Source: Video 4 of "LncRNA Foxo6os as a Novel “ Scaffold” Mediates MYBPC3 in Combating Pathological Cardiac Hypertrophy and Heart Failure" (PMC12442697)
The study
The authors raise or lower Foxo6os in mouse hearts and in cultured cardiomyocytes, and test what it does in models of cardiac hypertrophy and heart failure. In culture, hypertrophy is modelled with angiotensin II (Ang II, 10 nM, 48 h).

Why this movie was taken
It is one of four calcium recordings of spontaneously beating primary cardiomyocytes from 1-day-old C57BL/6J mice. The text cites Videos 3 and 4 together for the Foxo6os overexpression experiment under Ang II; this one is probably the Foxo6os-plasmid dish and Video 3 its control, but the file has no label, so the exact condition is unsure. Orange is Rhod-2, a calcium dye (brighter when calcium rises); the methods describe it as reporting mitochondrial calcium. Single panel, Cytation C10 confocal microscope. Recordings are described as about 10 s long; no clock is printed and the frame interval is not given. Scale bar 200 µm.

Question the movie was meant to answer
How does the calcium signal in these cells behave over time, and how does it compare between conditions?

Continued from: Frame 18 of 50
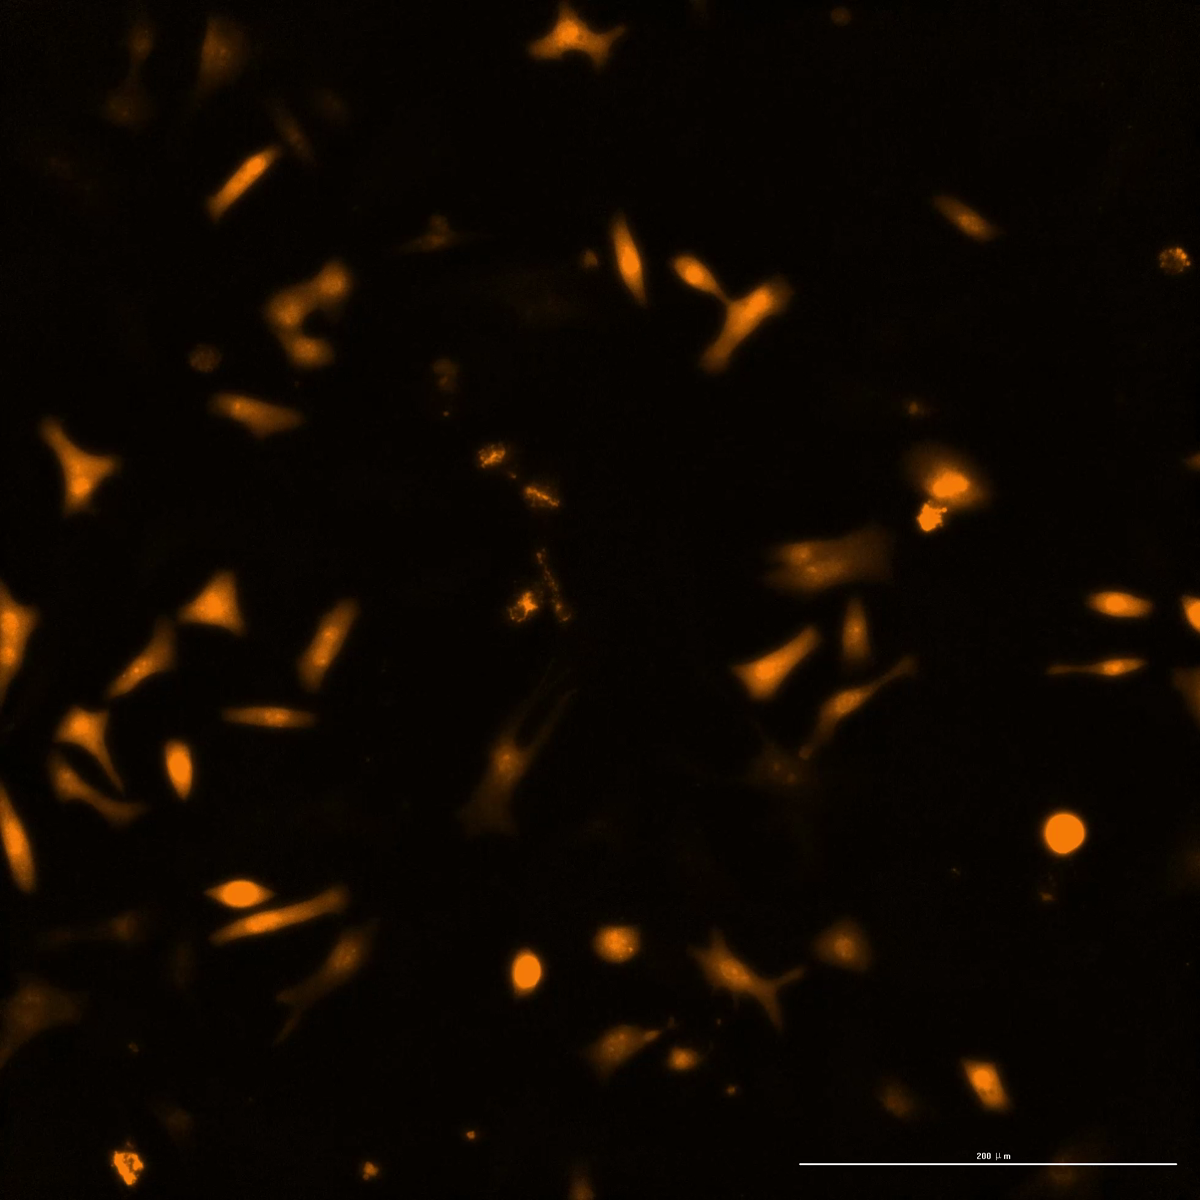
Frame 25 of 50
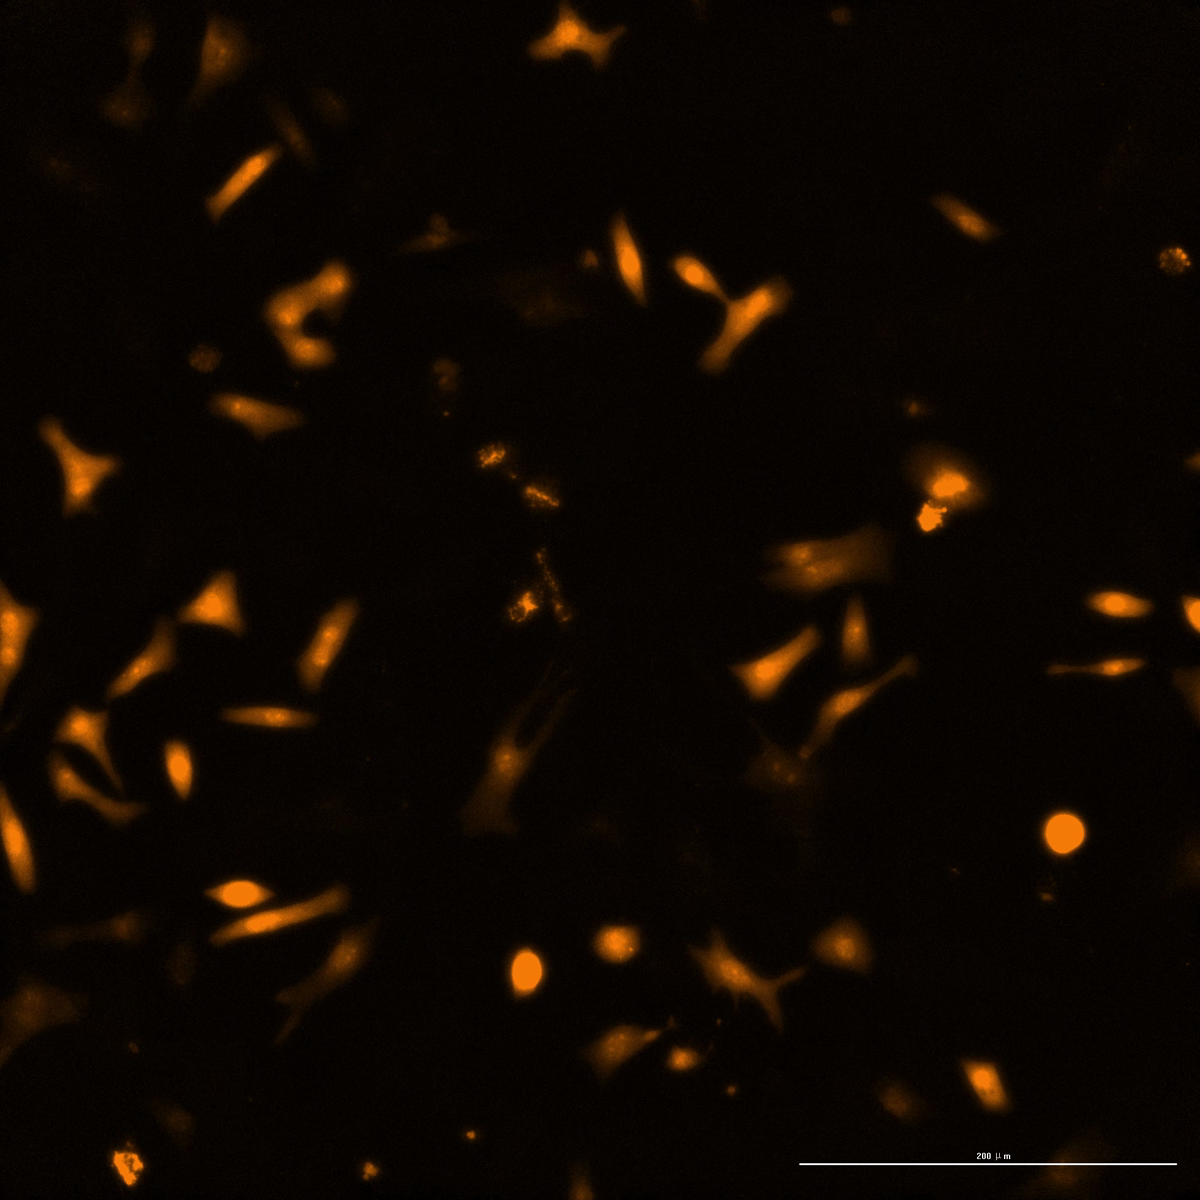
The last large rise spreads through the C-shaped group at frame 19, when its joined lobes brighten together in one frame, the two brightest by about 40 per cent. They had been climbing slowly since the start, and they stay high through frame 25. One frame for the whole group suggests either one cell or well-coupled neighbours, and the plateau again resembles sustained calcium elevation more than a beat.

Beating otherwise fades. The triangular cell's cluster, which rose together at frames 7, 13 and 18, gives no fourth joint rise by frame 25 and instead holds near its raised level. A few faint cells near the edges of the field still show small repeats, but these are only a fraction of their early size. Small signals could mean weaker release, or Rhod-2 with less room to brighten because resting calcium is already high.

Resting calcium signal keeps rising in many cells: about 26 of 61 cell regions gain more than 5 per cent in this interval and only five lose as much. The oval cell near the lower edge begins a faster climb around frames 23–25. Debris and the saturated round cell do not brighten, so a brighter lamp does not explain the rise. The wedge-shaped cell stays high. None of this can be assigned to Foxo6os here.

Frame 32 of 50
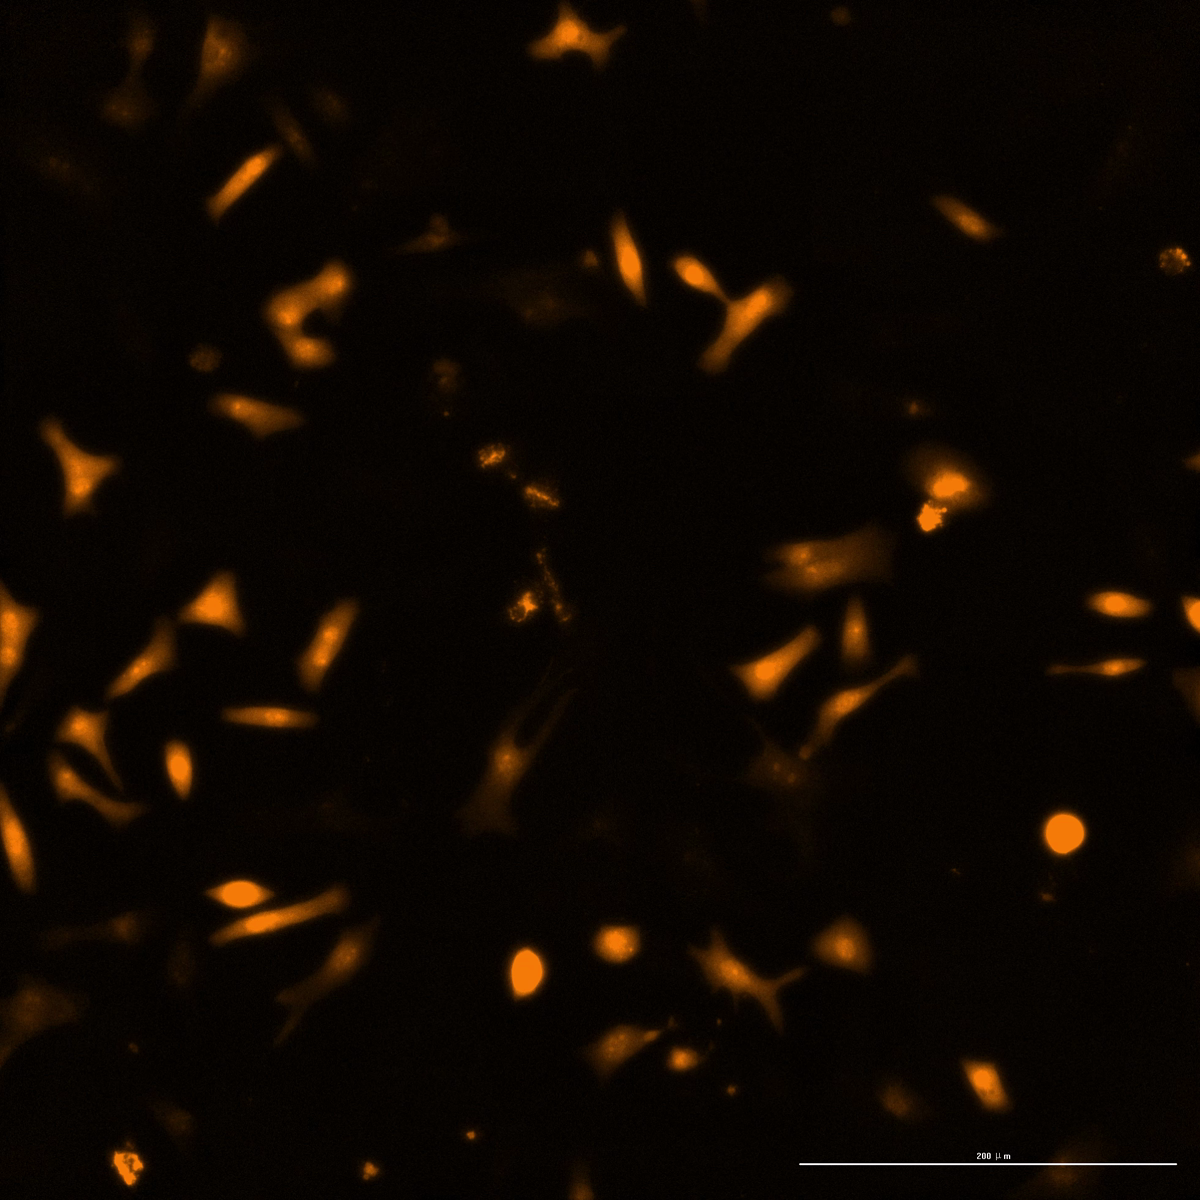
Abrupt calcium rises have nearly stopped, but the cells are not simply at rest: Rhod-2 creeps upward in some of them. The oval cell near the lower edge gains about another tenth, a rounded, spread cell to the right of it gains almost a fifth, and the elongated spindle below the broad cell and a separate spindle to the left each gain about a tenth. Across the field about 14 of 61 cell regions rise by more than 5 per cent and three fall. The broad cell and wedge-shaped cell change little.

A slow climb without beats would fit entry or leak from stores slightly exceeding removal by SERCA, the exchanger and mitochondria. Dead debris does not climb, which makes a change in illumination an unlikely cause. Light stress on dye-loaded cells is a possible shared influence; in other cardiomyocytes, laser light on the mitochondrial dye TMRM generates reactive oxygen species (PMC9146742).

Beating has not vanished everywhere: one faint cell near the lower left edge gives a small rise at frame 29, five frames after a similar one at frame 24. No cell visibly shortens. The wedge-shaped cell is still bright 18 frames after its jump, so a sustained calcium rise fits better than one beat with slow clearance.

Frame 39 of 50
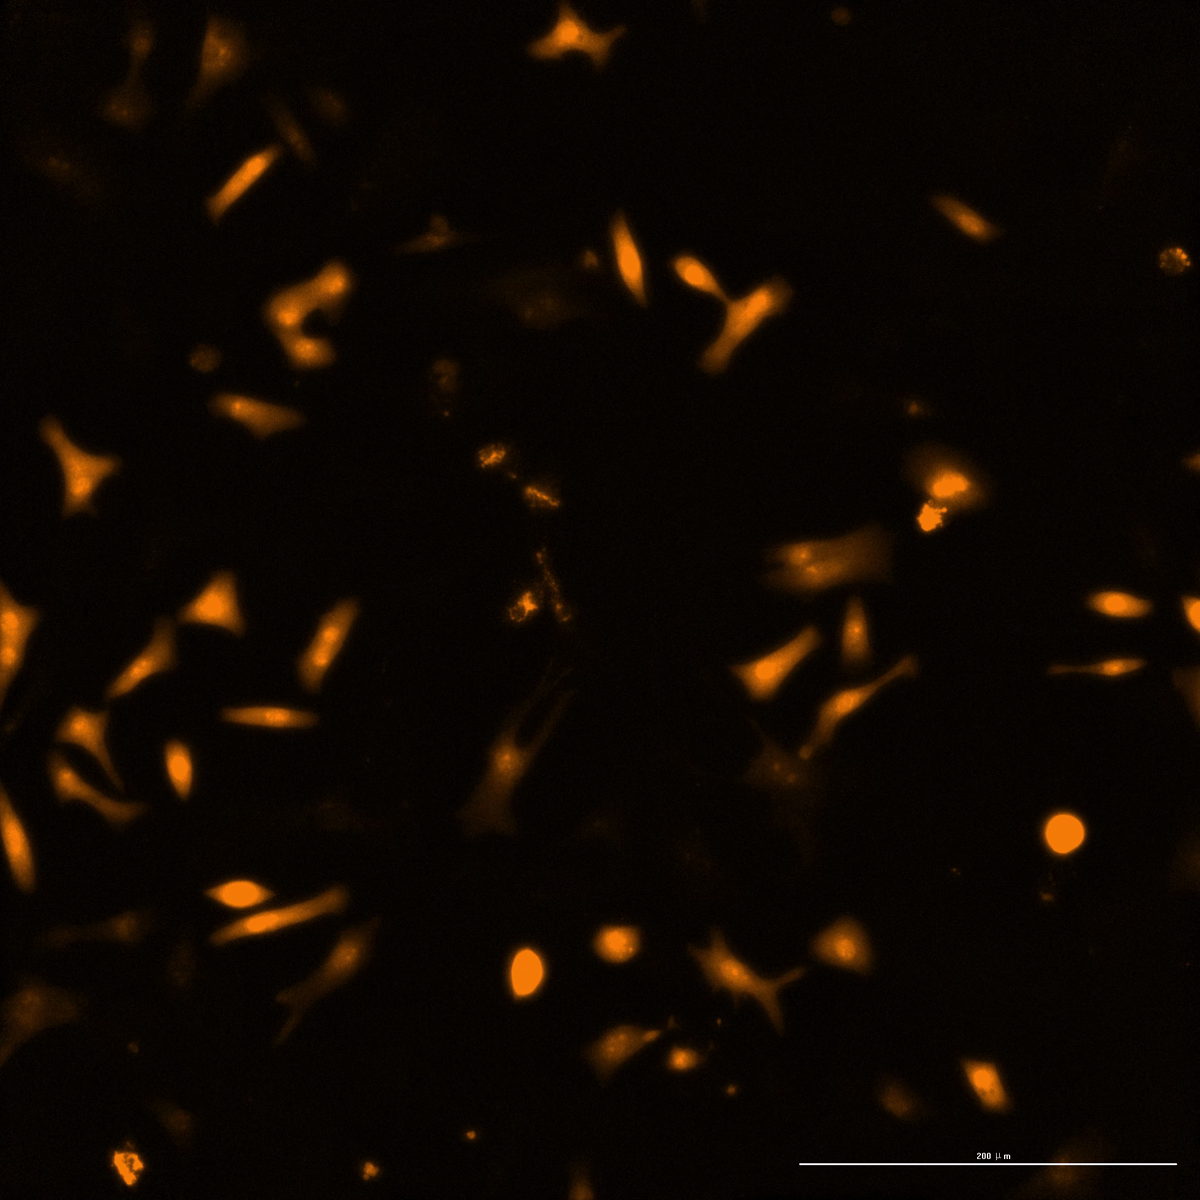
The cells stay without large transients from frame 32 to 39, while resting Rhod-2 continues a slower climb in a subset. The rounded, spread cell near the lower edge and the elongated spindle below the broad cell each gain more than a tenth, a separate spindle gains about a tenth, and the oval cell levels off near frame 36. About eight of 61 cell regions gain more than 5 per cent and one loses as much. Resting calcium is therefore still shifting, so calcium overload in some cells cannot be excluded; it is not spreading visibly from neighbour to neighbour.

A faint cell near the lower left edge still gives a small rise at frame 34, five frames after its last, so weak rhythmic release persists in at least one place. The broad cell has not visibly repeated its frame 3 rise, and no cell visibly shortens.

Elevated resting calcium could itself stop beats, by inactivating L-type channels or holding the membrane depolarised, or empty stores could leave too little to release. Calcium imaging alone cannot separate these from failed pacemaking. In rat embryonic cardiomyocytes next to a laser-killed cell, sustained high calcium temporarily impaired contraction and removed distinct calcium peaks (PMC7771078). The wedge cell's unchanging level still fits a sustained rise.

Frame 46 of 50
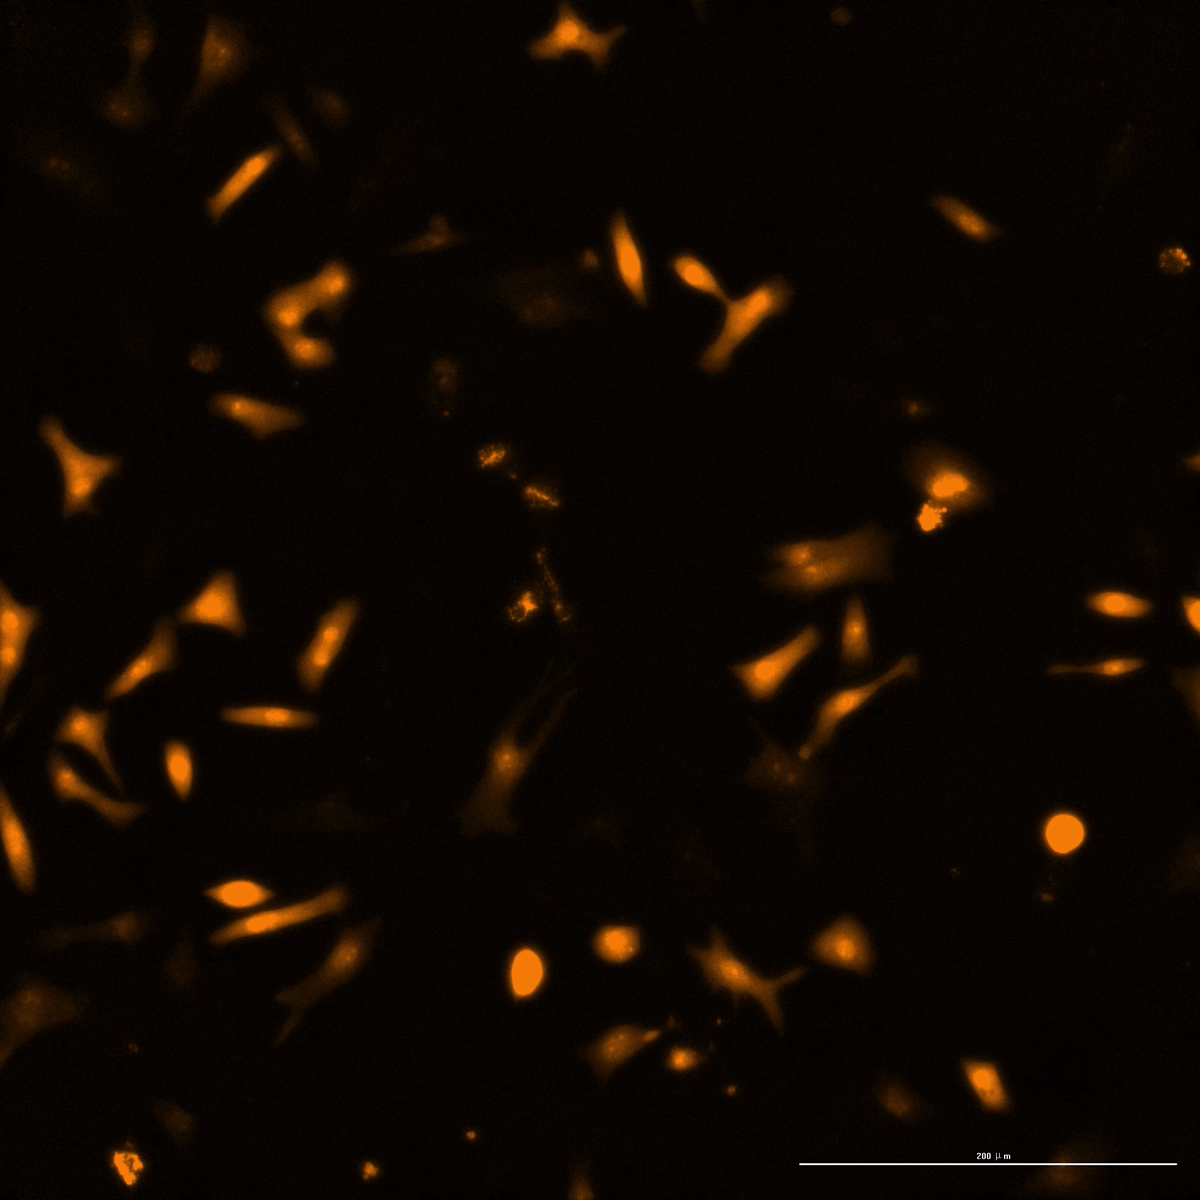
The culture settles toward a plateau from frame 39 to 46, with no new large calcium transient and no visible shortening. Rhod-2 is nearly level in the broad cell, the short spindle below it, the long rod and the wedge-shaped cell. A slow climb continues in a few cells, most clearly in the rounded, spread cell near the lower edge, which gains about a tenth, and in two spindles that gain about 5 per cent. The oval cell no longer rises. Entry and removal of calcium are probably coming into balance at a higher set level.

The rounded bodies inside several cells are still slowly brightening. In the rod-shaped cell they form a pair about 8 µm across, so they are more likely two nuclei than mitochondria; nuclear calcium or dye binding there may follow the raised cytosolic level. Diffuse signal around them still prevents any separate reading of mitochondrial uptake.

The lack of beats late in the recording is a loss, not a lifelong silence, because several of these cells beat repeatedly earlier. Only those early cycles can inform rate, release and clearance, and with about three frames per beat in the fastest cells, the shape of each transient is poorly sampled. Whether Ang II, Foxo6os or recording conditions ended the beating remains open.

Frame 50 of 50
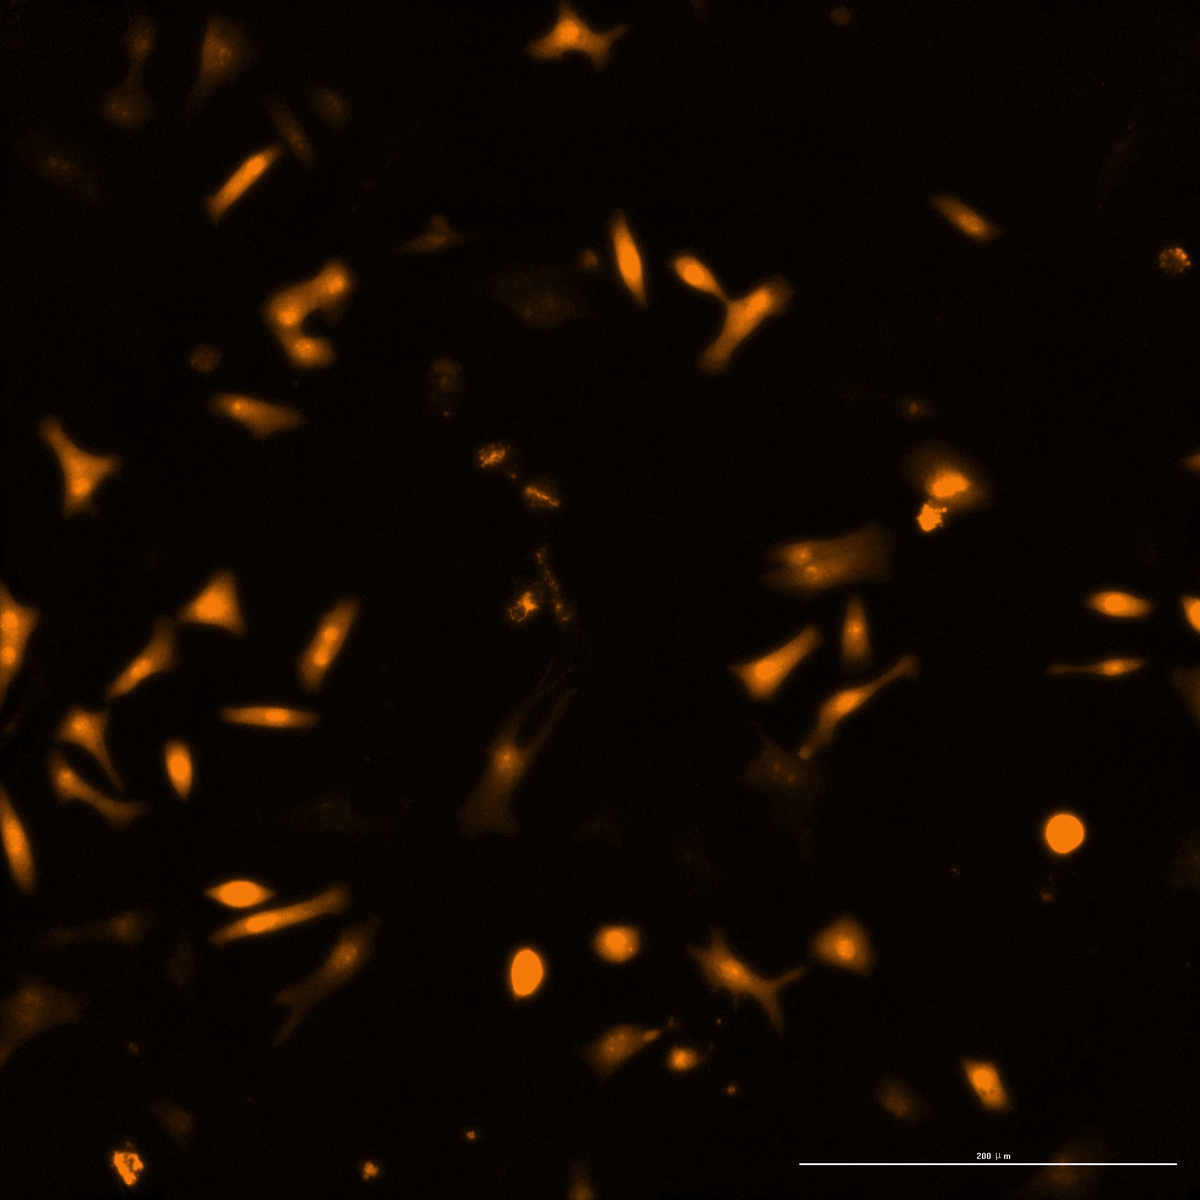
The cells end the recording on a calcium plateau: Rhod-2 stays level from frame 46 to 50 in the long rod, the triangular and branched cells and the broad cell, with no new large transient and no visible shortening. Only the rounded, spread cell near the lower edge and a few others still creep up.

The plateau is not the starting level. About 48 of 61 cell regions end more than a tenth brighter than at frame 1, and the typical region ends roughly half brighter, while debris and the saturated round cell end 2–6 per cent dimmer. Resting calcium has therefore probably risen across most of the culture, although Rhod-2 without calibration cannot give concentrations, and overload remains possible.

Rhod-2 does not report voltage, so missing transients do not prove that the membranes are electrically silent. Action potentials that trigger little release, or a dye with less room to brighten, could look the same. The early repeated rises show that some cells, including the triangular cell's cluster, had a rhythm and then lost it as resting signal rose. That order suggests a link but does not show that the rise stopped the beats. Any effect of Foxo6os under Ang II needs the matched control and repeated dishes.

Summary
In beating cardiomyocytes, depolarisation opens L-type channels, ryanodine receptors release stored calcium, and SERCA and the sodium-calcium exchanger clear it. Here two kinds of calcium signal occur. Some cells repeat brief rises: a branched cell at frames 3, 6, 9 and 12, a compact spindle at 4, 6, 8 and 11, several faint cells every three to five frames, and a cluster of three neighbours together at 7, 13 and 18. Repeated joint firing makes gap-junction coupling in that cluster likely. Other cells climb slowly, jump once and stay high, such as the wedge-shaped cell at frame 14 and the C-shaped group at frame 19.

Beat amplitude shrinks until, after about frame 20, only a few faint cells show small repeats. Resting Rhod-2 rises meanwhile: about 48 of 61 cell regions end more than a tenth brighter, and the typical region about half brighter. Debris and the saturated round cell dim slightly, so brighter illumination is not the cause. No shortening is visible at these events.

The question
The movie answers this partly. Over time the cells go from staggered early beats and jumps to a raised plateau. Cycles of three frames, or of five to six frames in the cluster, would be about 100 or 50–60 per minute if frames are 0.2 s apart, but that interval is unconfirmed and too coarse for transient shape. Diffuse signal means mitochondrial calcium cannot be isolated from cytosolic calcium.

The paper's other three recordings allow a limited comparison. In all four, beats fade while the typical bright area ends about 40–50 per cent brighter. Repeated rises cover roughly 29 per cent of bright area here and 13 per cent in Video 3, its probable control, but about half in Videos 1 and 2, where many cells beat in step. One field per dish and unlabelled conditions do not support a Foxo6os or Ang II effect; the shared fading points to something common to the recordings.

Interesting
1. Beating fades as resting calcium signal rises, in all four dishes. Light stress on dye-loaded cells is a possible cause: in other cardiomyocytes, laser light on the mitochondrial dye TMRM generates reactive oxygen species (PMC9146742). Confidence in the pattern is fairly high, in the cause low. Vary light dose, add an antioxidant, and record from a dish left dark until late.

2. Cells that jump once and stay high may differ from those that beat. They could be stressed or immature myocytes, or fibroblasts, which also raise calcium, for example to angiotensin II (PMC7072683). Confidence is low. Stain the same field for troponin T and vimentin, pace it electrically, and add nifedipine.

3. Paired rounded bodies, about 8 µm across in one rod-shaped cell, brighten slowly late on. They are probably nuclei, so nuclear dye may be mistaken for mitochondrial signal. Confidence is moderate. Add a nuclear stain and MitoTracker at higher magnification. In adult rat cardiomyocytes, reduced Rhod-2 gave a distinct mitochondrial pattern, with smaller and slower transients than cytosolic ones (PMC8818789).

